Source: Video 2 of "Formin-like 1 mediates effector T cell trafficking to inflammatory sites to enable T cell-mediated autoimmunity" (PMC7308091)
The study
The authors made FMNL1 knock-out (KO) mice and compared KO with control T cells in migration assays, including movement across a layer of blood-vessel-type cells under flow (transendothelial migration).

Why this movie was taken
It is the FMNL1 KO example of the flow-chamber assay; a separate video shows a control cell. Activated KO and control T cells, dyed different colours, were mixed 1:1 and perfused over a bEnd.3 mouse brain endothelial monolayer (pre-treated with TNF-α and CXCL10) under shear flow of 2 dyne/cm². Left: phase contrast; middle: CFSE dye (green), marking the KO T cell; right: overlay. In phase contrast, a T cell above the endothelial layer has a white halo, which the authors use to judge its position relative to the layer. Spinning-disk microscope, one image every 20 s; printed clock (min:s) runs from 09:40 to 28:40. Scale bar 10 µm.

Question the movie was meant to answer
How does a T cell lacking FMNL1 behave on the endothelial layer under flow, and where is it relative to that layer over time?

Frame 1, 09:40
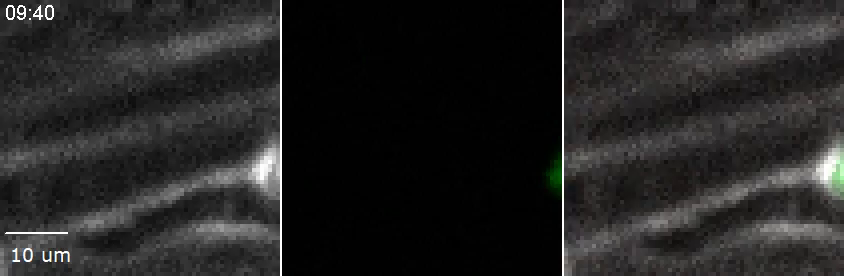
The system is an activated T cell deciding whether, and where, to cross a blood-vessel wall. The bEnd.3 endothelial cells form the barrier, and their long parallel ridges in phase contrast are probably elongated cell bodies and borders. From other work, TNF-α makes such cells display ICAM-1 and VCAM-1, and CXCL10 signals through CXCR3 on the T cell to activate its integrins. The T cell can then hold on against shear, crawl by actin polymerization and myosin contraction, and probe for a crossing site. Crossing means squeezing through a narrow gap, and the stiff nucleus is the hardest part to move. FMNL1, a formin, nucleates and elongates or bundles actin filaments, so the experiment asks which of these steps fails without it: adhesion, crawling, or passage through the layer.

At 09:40 the CFSE-labelled KO cell is only partly in the field, beside one of the endothelial ridges. The visible part is phase-bright, which places it above the endothelium, still on the flow-exposed side. One frame cannot show whether it is firmly arrested or crawling, and the cropped view hides its full shape. No T cell is visible on the rest of the monolayer here.

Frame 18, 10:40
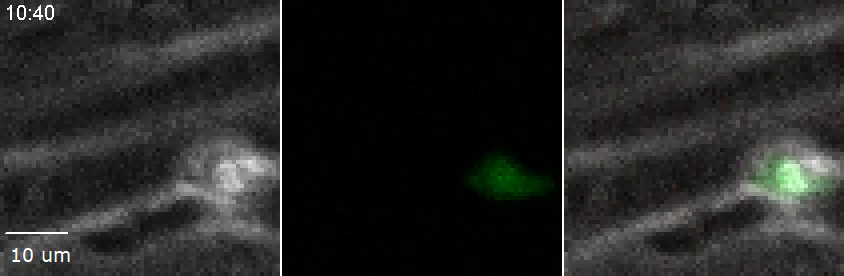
The KO cell is crawling on the endothelium. It has come fully into the field beside the same ridge, its front advancing roughly 4–5 µm per 20 s, or about 13–15 µm/min. A detached cell in this shear would be swept away almost instantly, so it must be held by adhesions, probably integrin bonds to ICAM-1 or VCAM-1. This settles the earlier doubt between firm arrest and crawling: without FMNL1, this cell can still adhere, polarize and move.

Its shape changes are those of amoeboid migration. At 10:20 the CFSE-filled body leads with a narrow trailing portion stretched behind it; by 10:40 the rear has drawn in, probably by myosin contraction, leaving a shorter tapered tail. The strong phase brightness at 10:20 puts the cell above the layer. By 10:40 it is dimmer and more diffuse, with a bright patch remaining, so the cell has probably flattened and spread. An early probe beneath the layer is possible, but nothing yet shows crossing.

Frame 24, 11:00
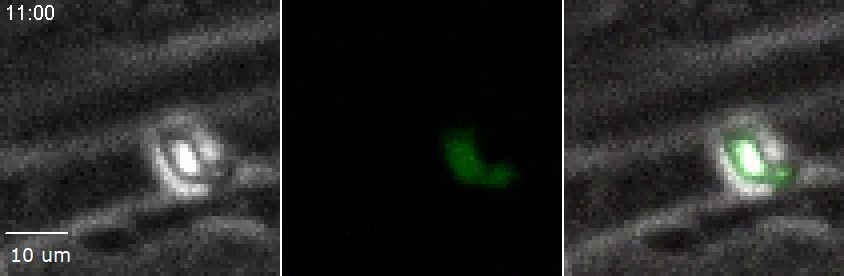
The KO cell keeps crawling and is clearly on top of the endothelium again. Its front gained about 4 µm in 20 s, much as before, while the rear came up slightly further, so adhesions at the back are still being released. The body now lies across the direction of travel as a broad front, with a small CFSE-filled lobe trailing behind a narrower neck. That lobe is probably the uropod, the contractile rear of a migrating T cell, so polarity persists without FMNL1.

A sharp white halo has returned around the main body, which suggests that it has rounded up and stands taller above the layer. The dimming at 10:40 was therefore reversible, fitting a brief flattening or a probe that was withdrawn, rather than the start of a completed crossing. The trailing lobe has little halo; it could be thin or partly tucked under an endothelial edge, and this frame cannot separate the two.

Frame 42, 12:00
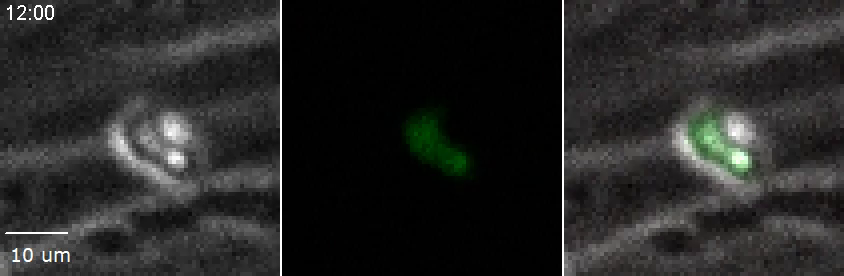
The KO cell is still migrating on top of the endothelium, but more slowly and unevenly. Its front advances about 6 µm in this minute, less than half its earlier pace, with most of the gain before 11:20 and after 11:40. The rear comes up slightly further, so the cell shortens, probably as myosin contraction and integrin release at the back outpace protrusion at the front. At 11:40 a small CFSE-filled speck lies just behind the tail, cut off or joined only by a very fine thread, and it is gone by 12:00; it is probably a retraction fibre, a sign that the rear is being peeled off its adhesions.

The main body rounds up at 11:20, with the trailing lobe behind a clear neck. By 11:40 the neck has widened, and by 12:00 the cell is a single bent, elongated body. As the main body loses its bright centre, the trailing lobe becomes phase-bright, which suggests that the front is flattening while the rear stands taller. That makes it less likely that this lobe was tucked under an endothelial edge. The cell keeps a strong halo along its front and one flank, so I see no sign of crossing. The pause could be a search for an exit site or a local change in adhesion. The bright spot without CFSE beside the cell is probably halo light.

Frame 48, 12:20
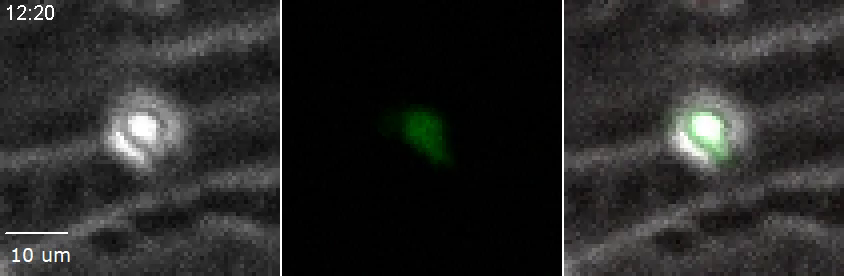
The KO cell has contracted into a compact, tall body that stays on top of the endothelium and hardly moves its main front forward. That front holds position to within about 1 µm while the rear comes up by about 4 µm, so the two lobes merge into one rounded mass with a short tapered tail. Myosin-driven contraction with release of rear adhesions would do this within 20 s. The body is now intensely phase-bright inside a nearly complete halo, so its bulk is clearly above the layer. The CFSE-free bright spot has gone as the cell changed shape, as expected if it was halo light.

A faint CFSE-filled extension now reaches about 3–4 µm ahead of the body and has no bright halo of its own. It is probably a thin new protrusion, made by actin assembly that does not require FMNL1. It could lie flat on the endothelium or be probing beneath an edge; one dim frame cannot tell which, and it is not yet evidence of crossing.

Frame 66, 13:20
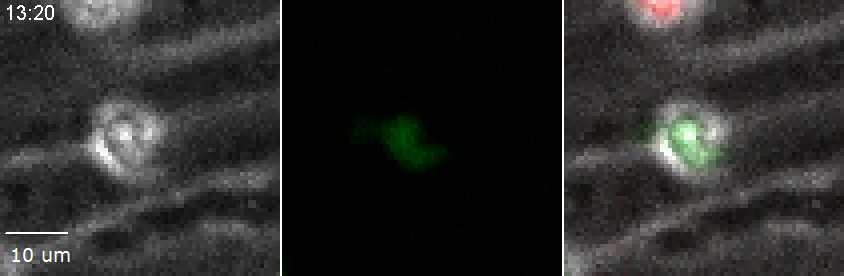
The KO cell has probably pushed its front beneath the endothelium while its bulk stays on top, the first good evidence of attempted crossing. The faint extension seen at 12:20 lengthens to about 7 µm ahead of the body by 12:40, when its far end is already phase-dark. By 13:00 it reaches a little further and has widened into a dark, CFSE-filled lobe without a halo. In the study's control movie, the part of a T cell that goes under the layer looks just like this: dimly labelled, phase-dark and halo-free. This favours a probe under the layer over a flat protrusion on top, so actin-driven protrusion through the barrier seems possible without FMNL1.

The main body follows by only about 3 µm and keeps its halo. Its bulk, probably including the nucleus, therefore remains above. By 13:20 the lobe is shorter and fainter and its dark outline has largely gone, so the cell may be withdrawing it or changing its depth; the body also becomes less phase-bright. Passage has not progressed to completion, but one retreat does not show that it has failed.

A T cell carrying the other dye, hence a control cell, has moved partly into view, phase-bright and so above the endothelium.

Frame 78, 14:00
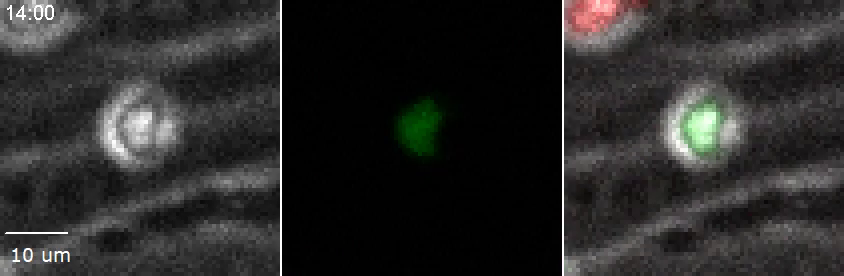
The KO cell has pulled its probe back and is entirely on top of the endothelium again, so this crossing attempt was abandoned. The faint CFSE-filled front lobe is gone by 13:40, within 20 s. The tapered rear draws in by 14:00, leaving a compact, phase-bright body with a strong halo along its former front. Its centre shifts back by about 3 µm, so the cell is retreating rather than following its probe. Myosin contraction and loss of front adhesions would explain this; adhesion under flow persists. A faint CFSE-filled nub of 1–2 µm already shows on the opposite flank at 14:00, perhaps a new front facing away from the old one.

The nucleus may have been unable to follow the first front, but it is unlabelled, and an unsuitable site would look the same. The control cell in the companion movie also draws in a halo-free lobe before it finally crosses, so one retreat does not establish an FMNL1 defect.

The partly visible control cell stays phase-bright and moves roughly 10 µm in 40 s, similar to the KO cell's early crawling pace. At 13:40 the edge of another CFSE-labelled, hence KO, cell shows briefly at the border of the field, too cropped to place in depth.

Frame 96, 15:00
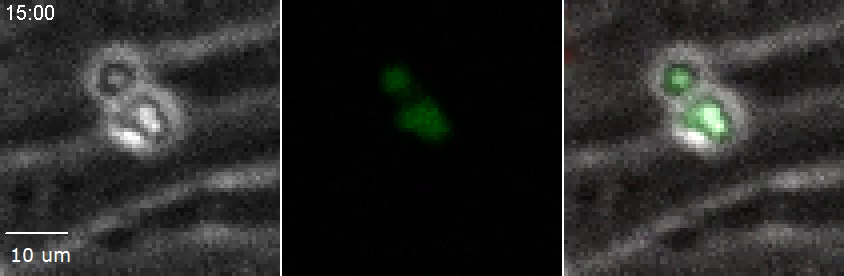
The KO cell has made a second, broader probing attempt from nearly the same spot, committing much of its cytoplasm, and again seems to have returned on top of the endothelium. By 14:20 it extends a faint, CFSE-filled sheet from its far flank, and by 14:40 this has spread sideways, with a small phase-dark lobe about 8 µm from the bulk. The cell now covers the largest area so far, about a third more than at 14:00. The CFSE peak in its body falls by about a third, and the body loses most of its phase brightness, so it has flattened as its cytoplasm spreads outward. Neither sheet nor lobe has a halo, and the body loses its halo on that side, so the protrusion probably lies beneath an endothelial edge, although a very thin lamella on top would also be dim. A bright halo remains on the opposite flank, so part of the bulk is still above.

By 15:00 the sheet is gone, and the small lobe is rounder, brighter in CFSE and ringed by a halo, joined to the body by a narrow neck. It has probably swollen or risen above the layer, perhaps as a bleb. Protrusion thus restarts readily without FMNL1, but the bulk has not followed, consistent with, though not proof of, a block at moving the cell's rear and nucleus. The control cell crawls out of view.

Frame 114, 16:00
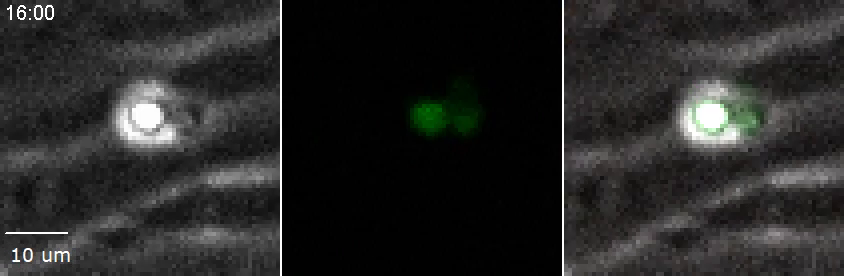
The KO cell has given up its second probe and started a third on a different side, while its bulk stays in place on top of the endothelium. The small lobe empties back into the body over about 40 s: it is smaller and dimmer in CFSE, with a weaker halo, by 15:20, and is only a speck at 15:40. Cortical contraction probably drives this. Because the lobe keeps some halo as it shrinks, its last part at least was on top of the layer, which fits a bleb or a withdrawn probe equally well.

A faint CFSE-filled extension appears on another flank at 15:40, before the old lobe has quite gone. By 16:00 it is a phase-dark lobe reaching about 8 µm from the body's centre, with a fainter sheet beside it. The halo is interrupted just there, so this part probably lies under an endothelial edge. The rest rounds into a compact, intensely bright sphere, suggesting that cytoplasm enters the probe while the bulk, probably with the nucleus, stays above. Without FMNL1 this cell can still repolarize and protrude within 20–40 s; the repeated failure so far is in bringing the body through.

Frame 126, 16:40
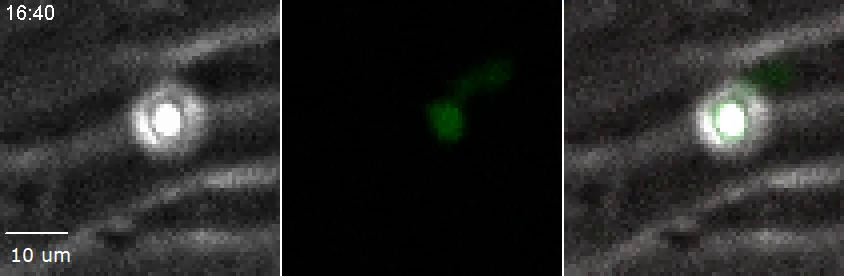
The KO cell has redirected its third probe and now sends its longest protrusion yet beneath the endothelium, probably, while its bulk stays on top. By 16:20 the phase-dark lobe has gone, and the fainter sheet beside it has become a tapering, CFSE-filled extension reaching about 12 µm from the body's centre. By 16:40 it reaches 13–14 µm and has a narrow neck with a wider far end. Most of the growth comes in the first 20 s. The extension has no halo and lies in a phase-dark strip between endothelial ridges; that strip was already dark, so its darkness alone is weak evidence for depth.

The body shifts about 3 µm, and its halo closes into a nearly complete ring around an intensely bright centre, so it remains tall above the layer. The neck may mark a narrow passage, with actin assembly driving the front onward while the bulk, probably including the nucleus, fails to follow. A thin protrusion spread on top remains possible. Long protrusions therefore do not require FMNL1.

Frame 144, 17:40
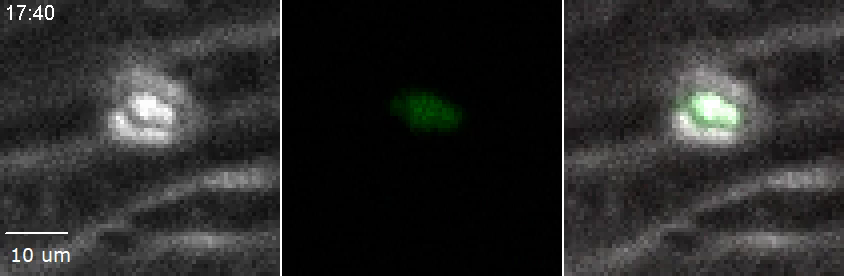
The KO cell has abandoned its longest probe and repolarized away from it, so its third attempt ends with the bulk still on top of the endothelium. At 17:00 the probe is thinner, but its tip has barely moved, while a small, dim CFSE-filled protrusion without a halo appears on another flank of the body. By 17:20 the long probe is gone and an unbroken halo surrounds an elongated, phase-bright body about 9 µm long. Because the new front appears before the old one collapses, the two probably compete for actin and polarity signals, with contraction emptying the probe once it loses.

By 17:40 the body has shifted about 3 µm, roughly away from the former probe. It now has a faint tip at its new front, where the halo is interrupted; this could be a lamella on top or another probe beneath an edge. Adhesion, protrusion and retraction all persist without FMNL1. The repeated failure to bring the body through fits a problem moving the nucleus, but unsuitable sites remain possible.

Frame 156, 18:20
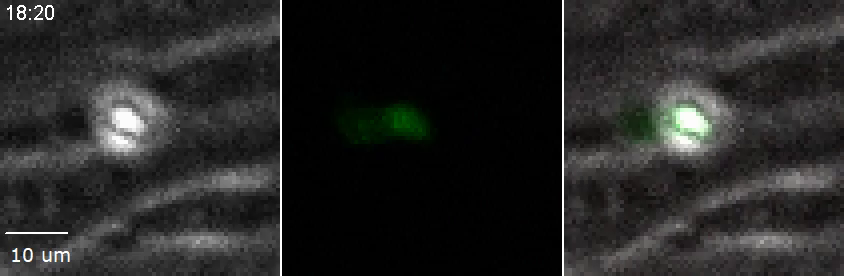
The KO cell has begun a fourth probe, and this time its bulk moves up behind the front. The faint tip seen at 17:40 was the start: by 18:00 a dim CFSE-filled extension has carried the front about 5 µm onward while the rear barely moves. By 18:20 both front and rear have advanced about 4 µm more. Protrusion thus comes first, then retraction of the rear, probably through myosin contraction and adhesion release.

The extension widens into a phase-dark, CFSE-filled lobe about 8 µm long. It has no halo and is darker than the endothelium there was before, which favours a position beneath the layer over a lamella on top. The body dims at 18:00, probably flattening, then contracts into a compact, intensely bright mass within its halo. Contraction may be pushing cytoplasm into the lobe, but the bulk, probably with the nucleus, remains above. Its advance shows movement toward the probable entry site, not yet passage through it.

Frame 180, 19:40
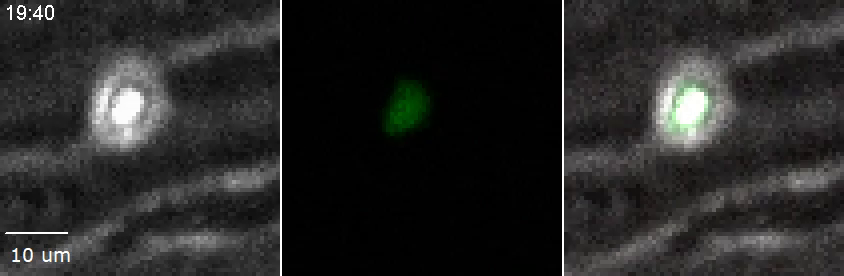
The KO cell gets further into its fourth probe than before, then withdraws it and is back entirely on top of the endothelium. By 18:40 the phase-dark, CFSE-filled front has gained about 2 µm and forked into two lobes, probably competing actin-driven fronts, and the rear has followed by a similar amount. By 19:00 one branch is gone and the remaining lobe is broad, while the body's phase-bright area shrinks. This suggests that more cytoplasm has moved forward, although the halo-ringed bulk, probably with the nucleus, still has not passed.

The reversal is abrupt. By 19:20 the lobe has vanished and an unbroken halo encloses a cell lengthened in a different direction, with two phase-bright swellings joined by a waist, both above the layer. By 19:40 these have merged into a compact body, shifted about 3 µm. Cortical contraction and renewed repolarization probably drive this. Four withdrawn probes strengthen the case for trouble completing passage without FMNL1, but this one cell cannot separate failed nuclear movement from an unsuitable site.

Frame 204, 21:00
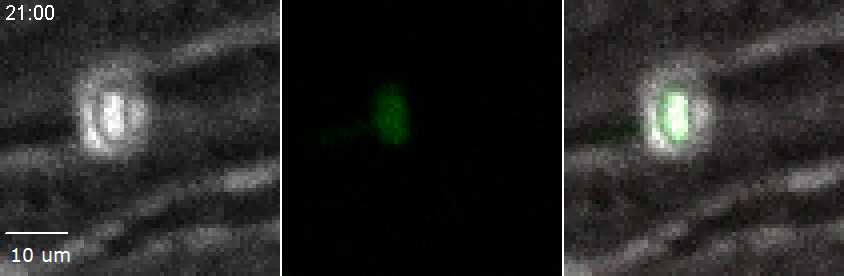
The KO cell makes and drops a short fifth extension, then reverses polarity and sends out a sixth probe, probably beneath the endothelium, while its bulk stays on top. By 20:00 the body lengthens toward one side, and by 20:20 a CFSE-filled extension without phase brightness of its own reaches about 7–8 µm from its centre. The halo runs along both sides of this extension and is open only at its tip, unlike the earlier probes, so most of it probably lay on top of the layer. The bright bulk shifts the opposite way instead of following. By 20:40 the extension has emptied back into a round, intensely bright body, probably by cortical contraction, and a faint protrusion is already out on roughly the opposite side.

That protrusion grows from about 10 to 12 µm by 21:00, becoming thinner. It lacks a halo and lies in a strip darker than at 19:40, which favours a position under the layer, although the darkening extends beyond the CFSE-filled tip. The body lengthens across the probe's direction and dims somewhat, but keeps its halo, so its bulk, probably with the nucleus, has not entered. Rapid repolarization without passage of the bulk is now a repeated pattern.

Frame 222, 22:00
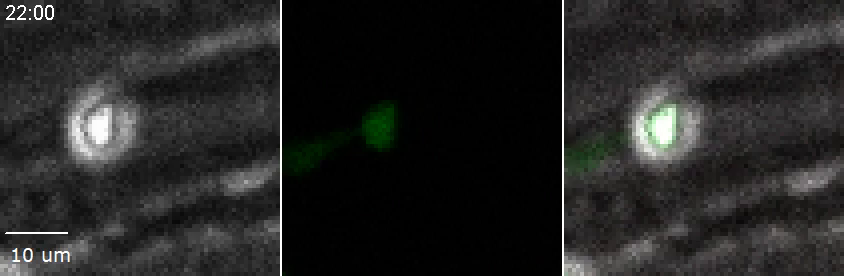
The KO cell extends its sixth probe further than any earlier one, and cytoplasm is probably flowing through a narrow neck into a front beneath the endothelium. By 21:20 the far end of the CFSE-filled extension widens. By 21:40 it is a lobe reaching the edge of view, and by 22:00 it is brighter and at least 16 µm from the body's centre, the longest reach so far, with its end out of sight. The part in view then holds about a third of the cell's CFSE, as much as the third and fourth probes did at their fullest, and more must lie out of sight.

The body shifts about 3 µm toward the probe and shortens from about 9 to 7 µm, tapering toward the neck. The lobe has no halo, and the endothelial ridge it overlaps loses over a third of its brightness while endothelium elsewhere stays steady, which favours a position under the layer. The body stays intensely bright within its halo, so its bulk, probably with the nucleus, remains above. Actin assembly in front and rear contraction could drive this transfer without FMNL1; whether the nucleus can follow is unresolved.

The edge of another CFSE-labelled, hence KO, cell shows at the border of the field around 21:40, too little of it to place in depth.

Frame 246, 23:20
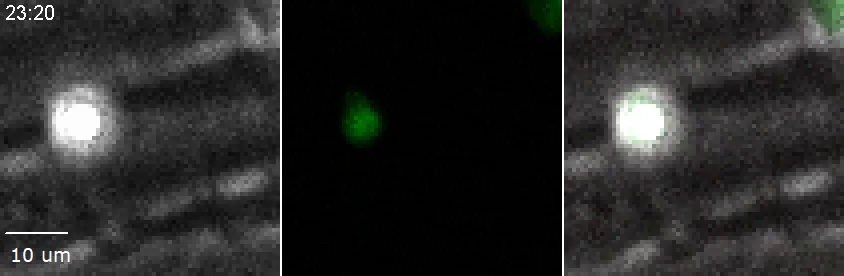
The KO cell abandons its sixth and longest probe, and all of it is back on top of the endothelium. Up to 22:20 the lobe holds its reach while the body rounds up and moves about 2 µm toward the neck, so the bulk comes to the probable entry site but does not go in. By 22:40 the lobe is dimmer and shorter, its end back in view, and by 23:00 it has gone.

As the lobe empties, CFSE builds up in the body, whose peak signal rises by more than half from 22:20 to 23:00, and the body's phase-bright core widens from about 5 to 8 µm. Cytoplasm is therefore returning to a taller, rounder cell, probably driven by cortical contraction. The endothelial ridge brightens again in step, linking its earlier dimming to the probe and favouring, without proving, a position beneath the layer. Even a large transfer of cytoplasm was thus reversible, which fits a failure to bring the nucleus through.

At 23:20 a small CFSE-filled bulge appears on another flank, perhaps a new front. Another CFSE-labelled, hence KO, cell enters at the edge, too cropped to place in depth.

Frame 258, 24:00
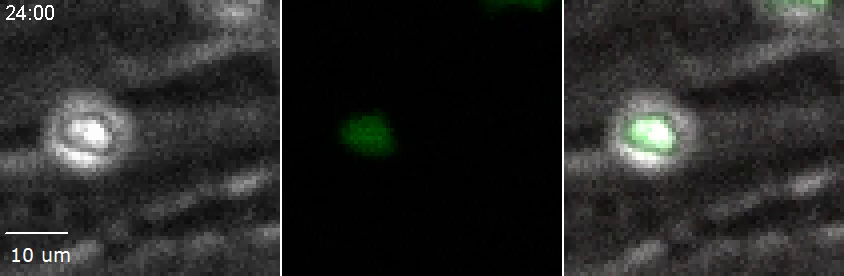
The KO cell stays on top of the endothelium between probes, first contracting and then spreading again. The CFSE-filled bulge seen at 23:20 is drawn in by 23:40, so it was a short-lived protrusion rather than a lasting front. The cell becomes a compact, intensely phase-bright sphere, probably as cortical myosin tightens after the sixth probe's collapse.

By 24:00 the cell has lengthened from about 7 to 9 µm and shifted roughly 1.5 µm. Its bright core shrinks inside a dark outline, and CFSE dims as it covers a larger area, which fits a flatter, spreading cell that is starting to repolarize; a small focus change could add to this. A continuous halo encloses all the CFSE signal, so this dimming is not entry beneath the layer, and no probe is visible. Adhesion under flow persists.

The neighbouring KO cell shows a halo around its visible part at 23:40, placing that part above the layer; less of it is in view by 24:00.

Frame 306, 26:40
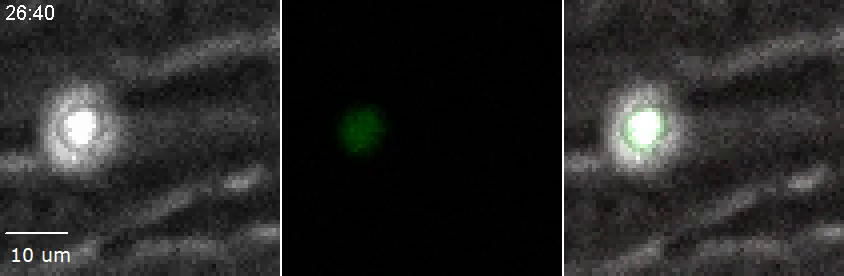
The KO cell makes and withdraws a seventh, smaller extension in two steps, again without moving its bulk through the endothelium. It first tightens slightly, so the spreading seen at 24:00 was brief and did not itself become a front. A faint CFSE-filled point appears on one flank at 24:40. By 25:00 it is a phase-dark lobe reaching about 7 µm from the body's centre but still rimmed by halo, so it probably begins as a thin lamella on top. It draws partly back by 25:20, then goes out again to about 8 µm by 25:40. The halo has now opened at the tip and along one side but stays bright along the other, so entry of the tip beneath an endothelial edge is possible, though less well supported than for the longer probes.

The lobe has shrunk to a nub by 26:00, and by 26:40 an unbroken halo surrounds a round, intensely bright cell. The bright core narrows slightly as the lobe extends and widens afterwards, suggesting that a little cytoplasm went out and came back, with cortical contraction probably driving its return. The body ends within about 2 µm of where it started, still adherent under flow. Protrusion and retraction thus continue without FMNL1, while the step that still fails is bringing the bulk, probably with the nucleus, through.

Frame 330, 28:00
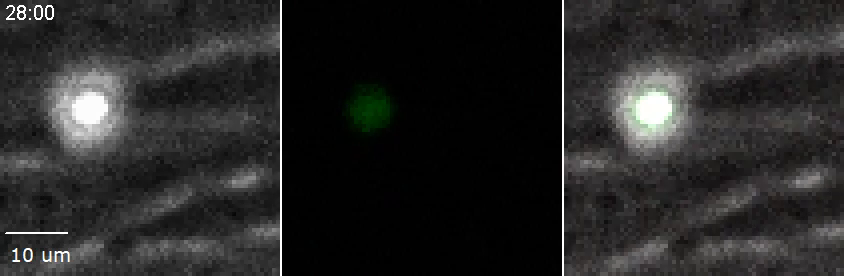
The KO cell makes no new probe in this interval and shuffles slowly across the top of the endothelium. It shifts about 3.5 µm in 80 s, far below its early crawling pace, with the largest step before 27:20, a pause to 27:40 and a smaller step by 28:00. It stretches into an oval about 8 µm long at 27:20, then is compact and round again by 28:00, probably through weak protrusion followed by cortical contraction. The movement could be slow crawling or partly a push from flow on a tall, lightly attached cell, but the small displacement means adhesion still holds.

An unbroken halo encloses all the CFSE signal throughout, so no part is detectably beneath the layer. After more than 18 min and seven withdrawn extensions, most of them probably probes beneath the layer, this FMNL1-deficient cell remains on the flow-exposed side. This fits trouble completing passage rather than starting it, although one cell with an unlabelled nucleus cannot show that the nucleus is the obstacle.

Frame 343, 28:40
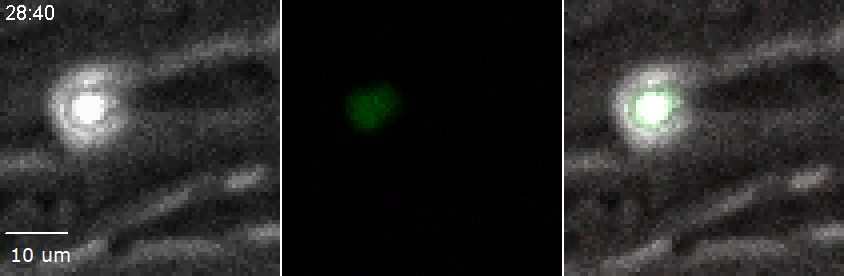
The KO cell pushes out a slight new front as the recording ends, while its bulk stays on top of the endothelium. By 28:20 a blunt, partly phase-bright CFSE-filled bulge appears on the flank facing the dark strip between endothelial ridges. The cell's edge there moves out by less than 1 µm, from about 4.4 to about 5 µm from the body's centre, and gains little more by 28:40, when the bulge is slightly less phase-bright and the halo is weak there. The front may be thinning as actin assembles. It could be a lamella on top, the start of an eighth probe or only a passing shape change, and it is too short to place in depth. The body barely shifts, and its bright core and remaining halo keep it above the layer.

Over 19 min, this FMNL1-deficient cell adheres under flow, crawls, repolarizes and repeatedly probes, but never visibly crosses. This fits a defect in completing passage, probably in moving the nucleus through, though the unlabelled nucleus and a single cell leave unsuitable sites possible; comparison with control cells must decide.

